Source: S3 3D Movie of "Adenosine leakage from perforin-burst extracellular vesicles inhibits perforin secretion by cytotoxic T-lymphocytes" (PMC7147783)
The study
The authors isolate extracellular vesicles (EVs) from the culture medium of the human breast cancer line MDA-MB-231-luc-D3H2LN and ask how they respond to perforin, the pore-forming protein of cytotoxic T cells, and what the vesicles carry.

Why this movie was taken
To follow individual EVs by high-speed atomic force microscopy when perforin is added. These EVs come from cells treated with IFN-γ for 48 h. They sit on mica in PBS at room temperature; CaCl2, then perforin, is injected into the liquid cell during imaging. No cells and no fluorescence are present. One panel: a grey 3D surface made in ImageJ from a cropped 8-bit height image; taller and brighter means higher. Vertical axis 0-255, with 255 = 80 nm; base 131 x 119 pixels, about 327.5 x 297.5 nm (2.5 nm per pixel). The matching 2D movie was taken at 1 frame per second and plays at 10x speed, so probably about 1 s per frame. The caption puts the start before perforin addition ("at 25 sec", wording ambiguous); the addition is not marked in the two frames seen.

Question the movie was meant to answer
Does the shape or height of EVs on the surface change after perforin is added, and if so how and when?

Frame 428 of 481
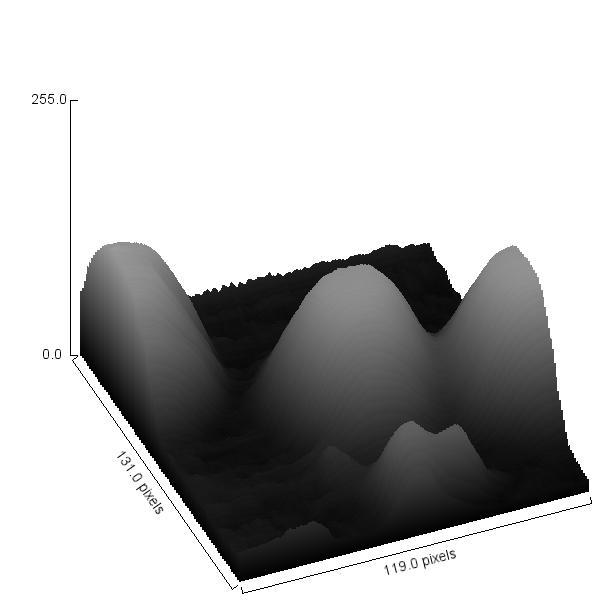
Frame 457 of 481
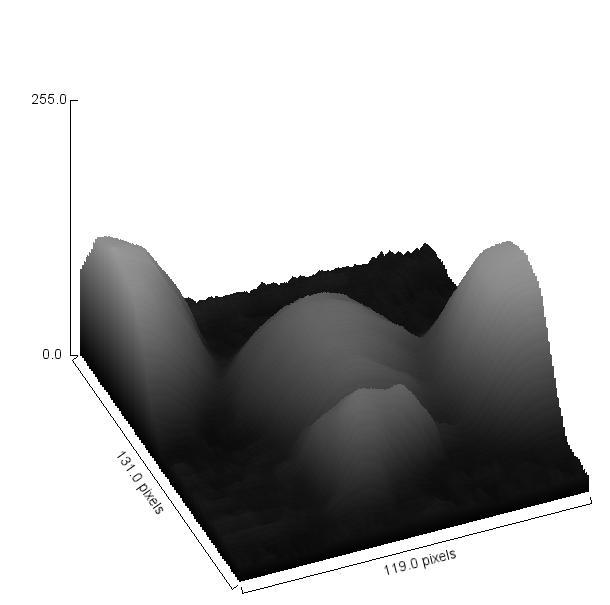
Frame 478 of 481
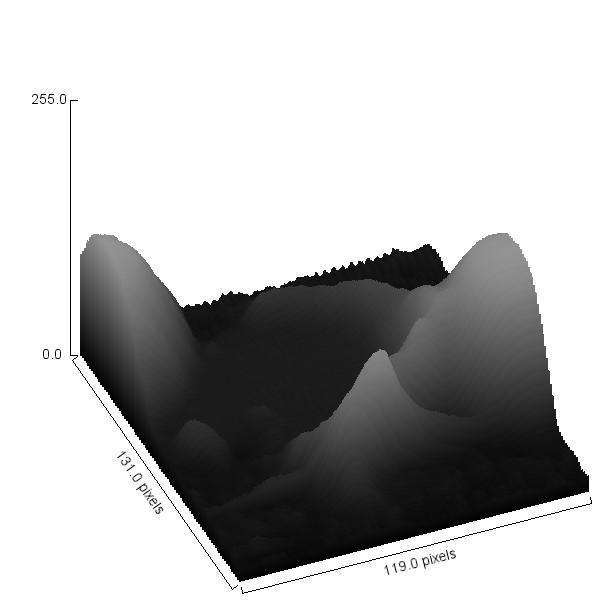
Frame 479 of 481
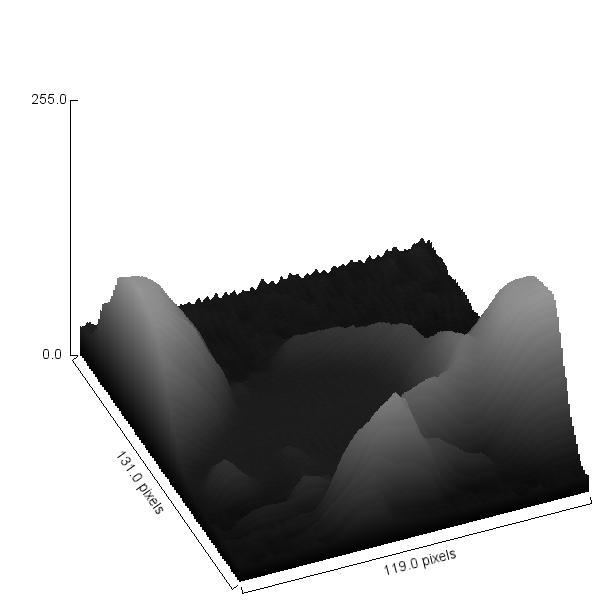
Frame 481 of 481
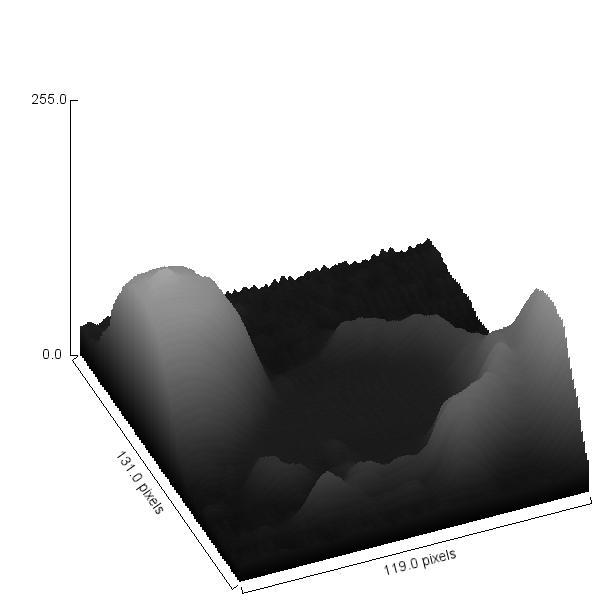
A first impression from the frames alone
The EV's membrane opens over seconds, not in a snap. The frames show a gap at the near side of the flattened EV at 467, which widens frame by frame and leaves a flat floor by about 471-473. It takes about 6-7 s if frames are 1 s apart. From established knowledge, a hole in a fluid lipid vesicle of this size on a solid support normally opens far faster than one scan. The slow, directional opening therefore suggests a membrane held back by proteins, ordered lipid, attached cargo or adhesion to the mica. Alternatively, the tip may peel the membrane a little further on each scan. Slow retreat of a damaged, protein-rich EV membrane would be a mechanical property worth measuring, whether or not perforin started it.

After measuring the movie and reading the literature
Torn vesicle skin peels back over seconds
Four of six vesicles from cancer cells that were seen to open or collapse under a scanning tip did so over several seconds rather than at once, but these movies cannot show whether the membrane is slow by nature or is pulled by the tip.

The decisive tests could not be run: no movie changes frame rate or force or pauses the scan, and there is no pure-lipid control. What follows confirms the observation and leaves its cause open.

In the 2D version of this movie the tallest vesicle sags from 121 to 72 display units over frames 451-466, with no visible hole. A gap then appears at the lower left edge. After drift correction it covers 0.07 of the footprint at frame 467, 0.33 at 470, 0.64 at 472 and 0.82 at 478; its equivalent radius grows about 7-8 nm per frame before levelling. A flat floor, probably the lower membrane, and a curved ridge remain. Drift and duplicate frames do not explain it.

Slow opening is frequent but not general: 4 of 6 openings or collapses take several frames and 2 of 6 take one or two. These come from three fields. In S2 one vesicle opens over about six frames and stays half open for over a hundred scans, while its neighbour opens 0.40 of its footprint in one frame. The calcium-only S1 movie shows 0 of 3 vesicles opening in viewed frames. Yet all three sag, one from 198 to 122 units, so sagging does not mark perforin.

Tip or membrane? For the tip: streaking on the vesicle follows hole growth in S3 (rank correlation 0.81), and residue ends rightward in 4 of 5 measured vesicles, the side to which streaks trail. Against it: streaking is at baseline in the first four growth frames, 4 of 5 is not significant, S3 residue also shifts strongly downward against the slow scan, the S4 front runs against that axis, and one S5 vesicle leaves material left and up. I put tip help at about 45%, intrinsic holding at 30% and perforin at the edge at 12%. Listeriolysin O enlarges bilayer damage progressively, with assembly near 5 nm/s, while protein-rich red-cell vesicles behave like fluid liposomes.

The source paper prints this event in Fig 1B, states in its reviewer response that hole size changed over time and gives sizes at burst, and admits that AFM settings destroyed vesicles. S2 Fig shows related events and S3 Fig only diameters. Left as new are a growth curve, the spread between vesicles and the comparison with scan direction: a caution more than a discovery.

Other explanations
1. Membrane slow by itself, held by protein or mica contacts (about 30%). FOR: baseline streaking in the first four growth frames; arrest in S2; motion against the scan axes in S4 and S5; S5 small EV first spreads (626 to 799 px, frames 4-16) then shrinks to about 227 by frame 49. AGAINST: 2 of 6 EVs go within 1-2 frames, one beside a slow EV under the same tip; protein-rich red-cell EVs indent like fluid liposomes (PMC6251882).
2. Perforin acting at the hole edge (about 12%). FOR: listeriolysin O, another pore-former, disrupts bilayers progressively as a 'lineactant', with assembly near 5 nm/s (PMC4841516), similar in scale to 7-8 nm/s here. AGAINST: different protein; authors could not see perforin assembly; arrest in S2 with perforin still present.
3. Imaging or display artefact (about 2%). AGAINST: same in the 2D movie after drift correction; neighbours intact.
Remainder: mixtures or unknown.
Sagging itself is no evidence for perforin: in calcium-only S1 the three EV peaks fall 198 to 122, 156 to 126 and 132 to 119 while their areas grow.

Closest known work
PMC7147783 (source, opened): same events; growing hole printed in stills and stated to change with time. Left as new: a growth curve, the 4 of 6 against 2 of 6 spread, and the comparison with scan direction.
PMC4841516 (opened, passages): high-speed AFM of listeriolysin O on bilayers, with assembly about 5 nm/s, insertion about 2 nm/s and processive disruption. Same: pore-former, HS-AFM, gradual damage. Differs: other protein, supported model bilayers, not EVs.
PMC6251882 (opened, passages): indented red-cell EVs collapse in about 40% of cases, some break open. Differs: deliberate indentation, no opening kinetics.
PMC6957514 and PMC7396484: search abstracts only (annexin-V at membrane defects; vesicle AFM protocol).
No paper plotting second-by-second opening of a single EV was found in title and abstract searches of open papers.

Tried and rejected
- Slow-scan peeling as sole cause: rejected; fronts run with the slow axis in S3 and against it in S4. Direction (bottom to top) is read from S1 and S5 interruptions; S3's own background at 479 fits but is not decisive.
- Fast-scan sweep as sole cause: not sustained (S5 small EV, downward residue in S3 and S4).
- First streak measure included the mobile front particle and was unrelated to growth (hand-calculated r about -0.07); with it excluded the link appears.
- First hole threshold gave a false 5-11% before opening; corrected in a check.
- S4 and S5 hole series flickered, so area above a level was used.
- Grey calibration from the 3D view failed.

